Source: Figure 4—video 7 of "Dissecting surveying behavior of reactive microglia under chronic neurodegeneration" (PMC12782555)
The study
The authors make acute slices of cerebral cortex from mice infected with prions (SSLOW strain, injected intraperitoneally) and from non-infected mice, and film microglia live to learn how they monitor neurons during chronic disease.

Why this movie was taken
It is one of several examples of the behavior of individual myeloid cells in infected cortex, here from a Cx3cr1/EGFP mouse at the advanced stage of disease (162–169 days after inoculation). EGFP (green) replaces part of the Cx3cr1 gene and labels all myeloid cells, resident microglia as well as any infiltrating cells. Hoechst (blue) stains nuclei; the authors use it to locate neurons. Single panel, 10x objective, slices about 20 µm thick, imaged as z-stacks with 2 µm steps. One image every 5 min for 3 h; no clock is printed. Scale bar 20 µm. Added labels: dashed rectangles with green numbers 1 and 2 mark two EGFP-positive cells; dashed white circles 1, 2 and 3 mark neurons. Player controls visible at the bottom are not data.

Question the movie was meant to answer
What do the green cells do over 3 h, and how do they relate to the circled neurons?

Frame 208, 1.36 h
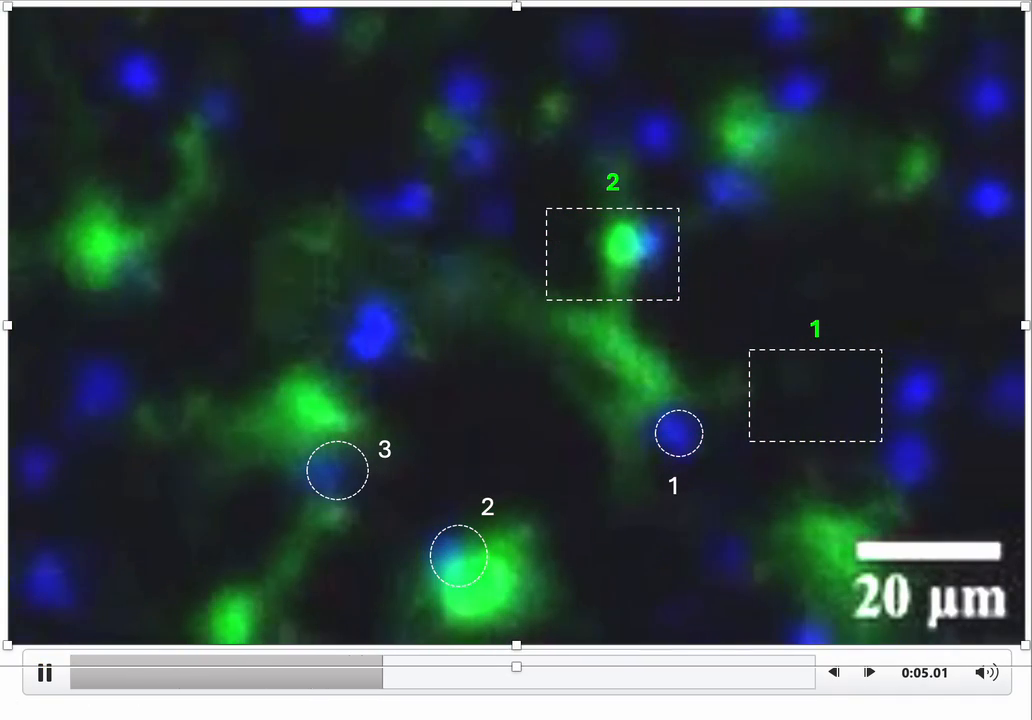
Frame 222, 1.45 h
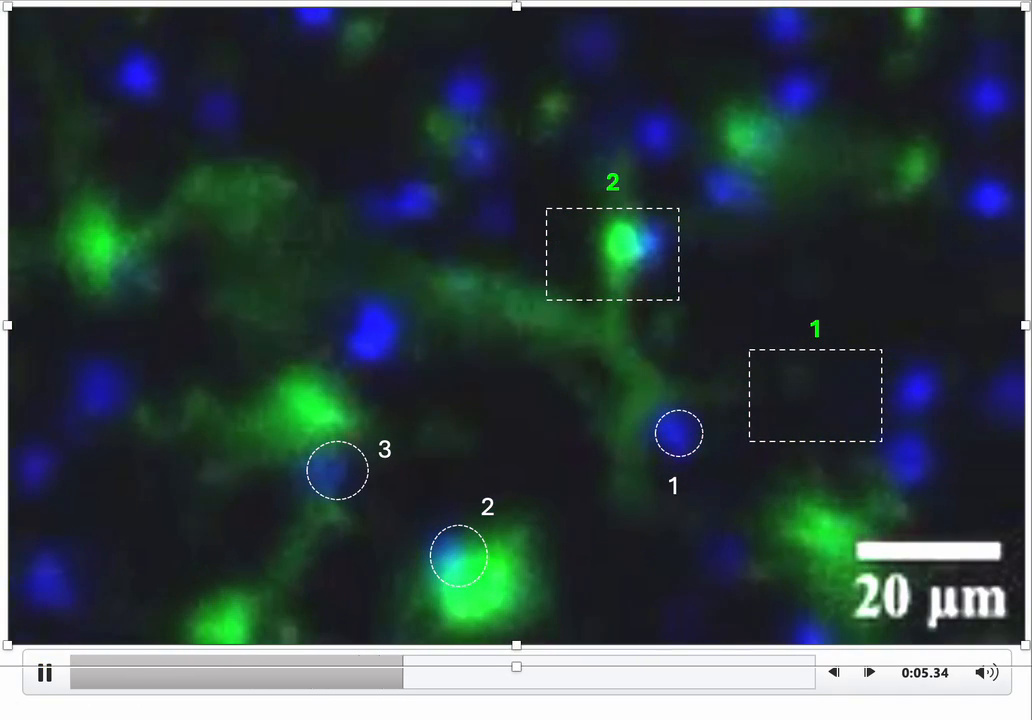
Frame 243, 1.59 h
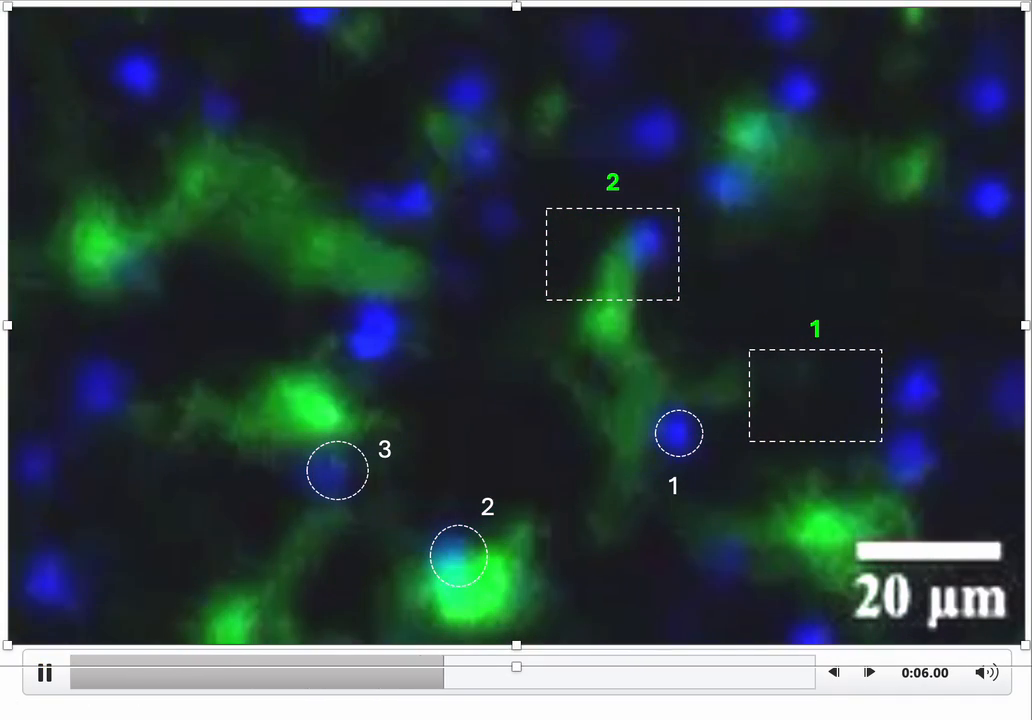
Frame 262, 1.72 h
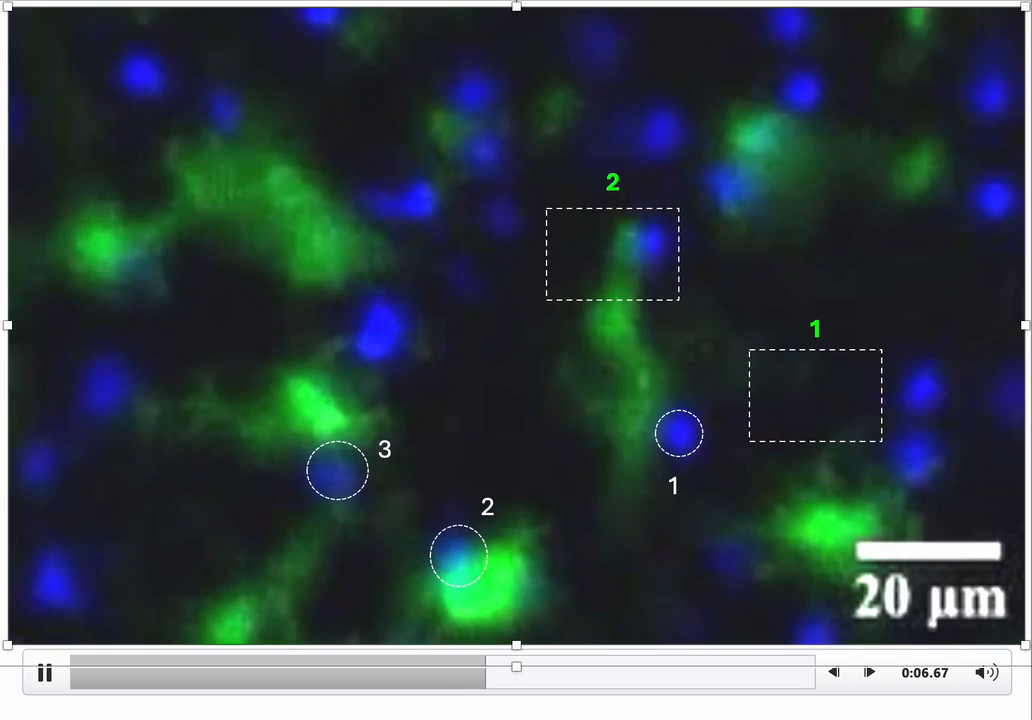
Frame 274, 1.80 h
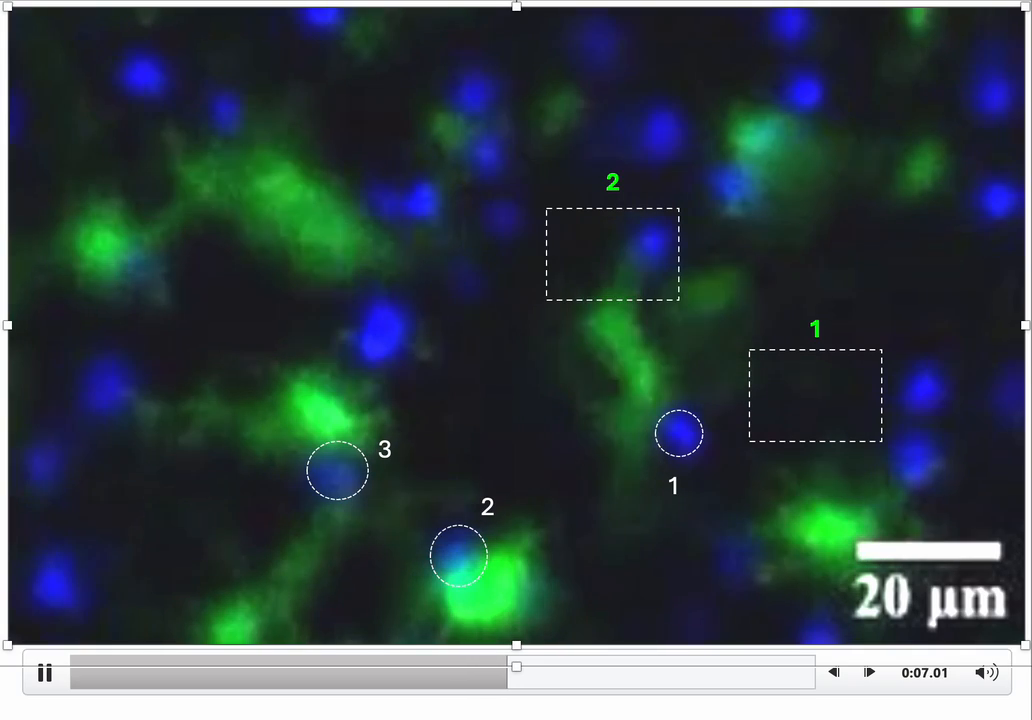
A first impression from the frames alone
Cell 2's body starts moving in the image step after cell 1 lets go of the neuron. Seen: cell 2's round body barely moves relative to the tissue for about 85 min of slice time, although its process already reaches neuron 1. Cell 1's tail thins and separates (1.45-1.54 h). In the next 5-min image (1.59 h) cell 2's EGFP leaves its round body and moves about 10 µm down the process toward neuron 1, where it later settles. Inference: this is a possible handover at one neuron. Cell 1 may have blocked cell 2 through contact repulsion, held its process mechanically, or competed for the same adhesion site. A single pair could coincide by chance.

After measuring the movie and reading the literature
Second microglia moves as the first one leaves
In one prion-infected brain slice, a microglia whose body had sat still for about 90 minutes moved toward a neuron just as another microglia finished leaving it, but four cells in three other movies also paused and then jumped with no departing cell noticed, so one pair cannot show that the departure mattered.

What cannot be tested comes first. Whether one microglia's departure releases another needs many encounters, two-colour labels, faster imaging and removal of the first cell. There is one pair here, and my automatic search for more failed its known cases (1 of 5 recovered).

What is seen is clear. Cell 2's process lies near neuron 1 when cell 1 arrives; the two are separate at first, then their green merges on one trunk. Cell 1 later streams away. Its bulk leaves by 85 min, a faint strand remains at 90 min, and the strip is at background at 95 min. Cell 2's body moves no more than 0.7 µm per image through 90 min, then 6.6 µm and 4.2 µm in the next two images, and comes to rest about 6-7 µm from the neuron's nucleus. Focus is steady, and five of five other cells show no jump. Complete separation and the first step share one 5-min interval, so their order is unresolved.

Four hand-tracked cells in three other movies also pause and then jump. In Figure 4-video 1 the cell waits about 50 min with its process on two neurons; before that process arrived the target held only background green. For the other three cells I noticed no departing cell, but did not measure it. A blocking cell is thus not always needed for this kind of pause. That does not show it had no effect here.

The timing argues the other way. If starts were spread evenly, a match this close has a chance of about 0.06; looser assumptions give up to 0.36. The failed detector's low start rate, about 2% per image, does not favour coincidence either, although it misses jumps. The pair was picked after viewing, which weakens any such figure.

Cell 2 also sat beside a nucleus that stayed behind. It may have been ending a contact there; the nucleus is not identified.

The authors show the sequence in Figure 4b and describe sequential visits and process-first body movement. They do not measure the timing in the passages read, and Figures 2, 3 and 5 add no handover. Contact repulsion has been proposed for spacing retinal microglia. What is left as new is one near-coincidence. I put ordinary stepwise migration with coincident timing at about 68% and true release at about 18%; the cause is undecided.

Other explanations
1. Release by cell 1 (contact repulsion, holding, or competition for the site): about 18%. For: timing; the cells overlap on one trunk. Against: 1 pair, picked after viewing; 4 cells in 3 movies pause and jump without a departing cell noticed; order unresolved within 5 min; green remained on the trunk throughout, so a collapse of cell 2's process was not seen. Which mechanism: untested.
2. Cell 2 was engaged with the nucleus beside it and left when that contact ended: about 30%, compatible with and included in the best explanation. For: a bright nucleus about 3 µm from its body stays when the EGFP leaves. Against: nothing identifies it as neuronal.
3. A shared cue moved both cells: about 8%. Against: 5 of 5 other tracked cells show no jump at that step; a cue local to neuron 1 is not excluded.
4. Focus or stage artefact: under 3%.
5. Branches of one cell: under 3%; a gap separates them early. Exchange of material or identity after merging is not excluded.

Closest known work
Nearest, opened: PMC12782555, the source paper. Same: the same two cells, the sequence of visits, and process-first body movement. Left as new: only the near-simultaneity of departure and start, in 1 pair, with no tested cause.
PMC8608893 (opened, passages): retinal microglia; direct cell-cell contact best explains regular spacing; states that contact repulsion was not reported in microglia. Differs: developing retina, no shared neuron, no release event.
PMC13365027 (opened, keyword passages): same laboratory; abstract reports mobile bodies in a subset of aged microglia; no passage on sequential visits was returned.
PMC9592609 (opened, passages): territory-dependent competition between astrocytes and microglia for debris; a different event.
Not opened: PMC12157537 (preprint of the source study), PMC4398973 (hemocyte contact repulsion), PMC11790904 and PMC7490296 (neurons: leading process, then body); abstracts or listing only.

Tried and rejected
Automatic count of starts with a departing neighbour: a first version found 17 starts, 1 with a neighbour moving away, but missed cell 2. A retuned version found 0 of 23 and 0 of 24 with a neighbour leaving, but recovered 1 of 5 known cases and missed the one pair that should score. Zero therefore carries no weight.
Focus jump or stage shift at frame 238: rejected. Field-wide movement: rejected.
Shrinkage of cell 2's body as a precursor: saturated area fell 2531 to 908 px over images 0-18, but two comparison cells fell from 2794 to 630 and 3877 to 236 (a third changed little, 7978 to 6800), so brightness or focus may explain it.
A first phase-correlation script failed; the brightness-weighted body measurement in a check was contaminated by cell 1 and replaced. Searches for a handover at one neuron returned the source study, its preprint and papers on other subjects.

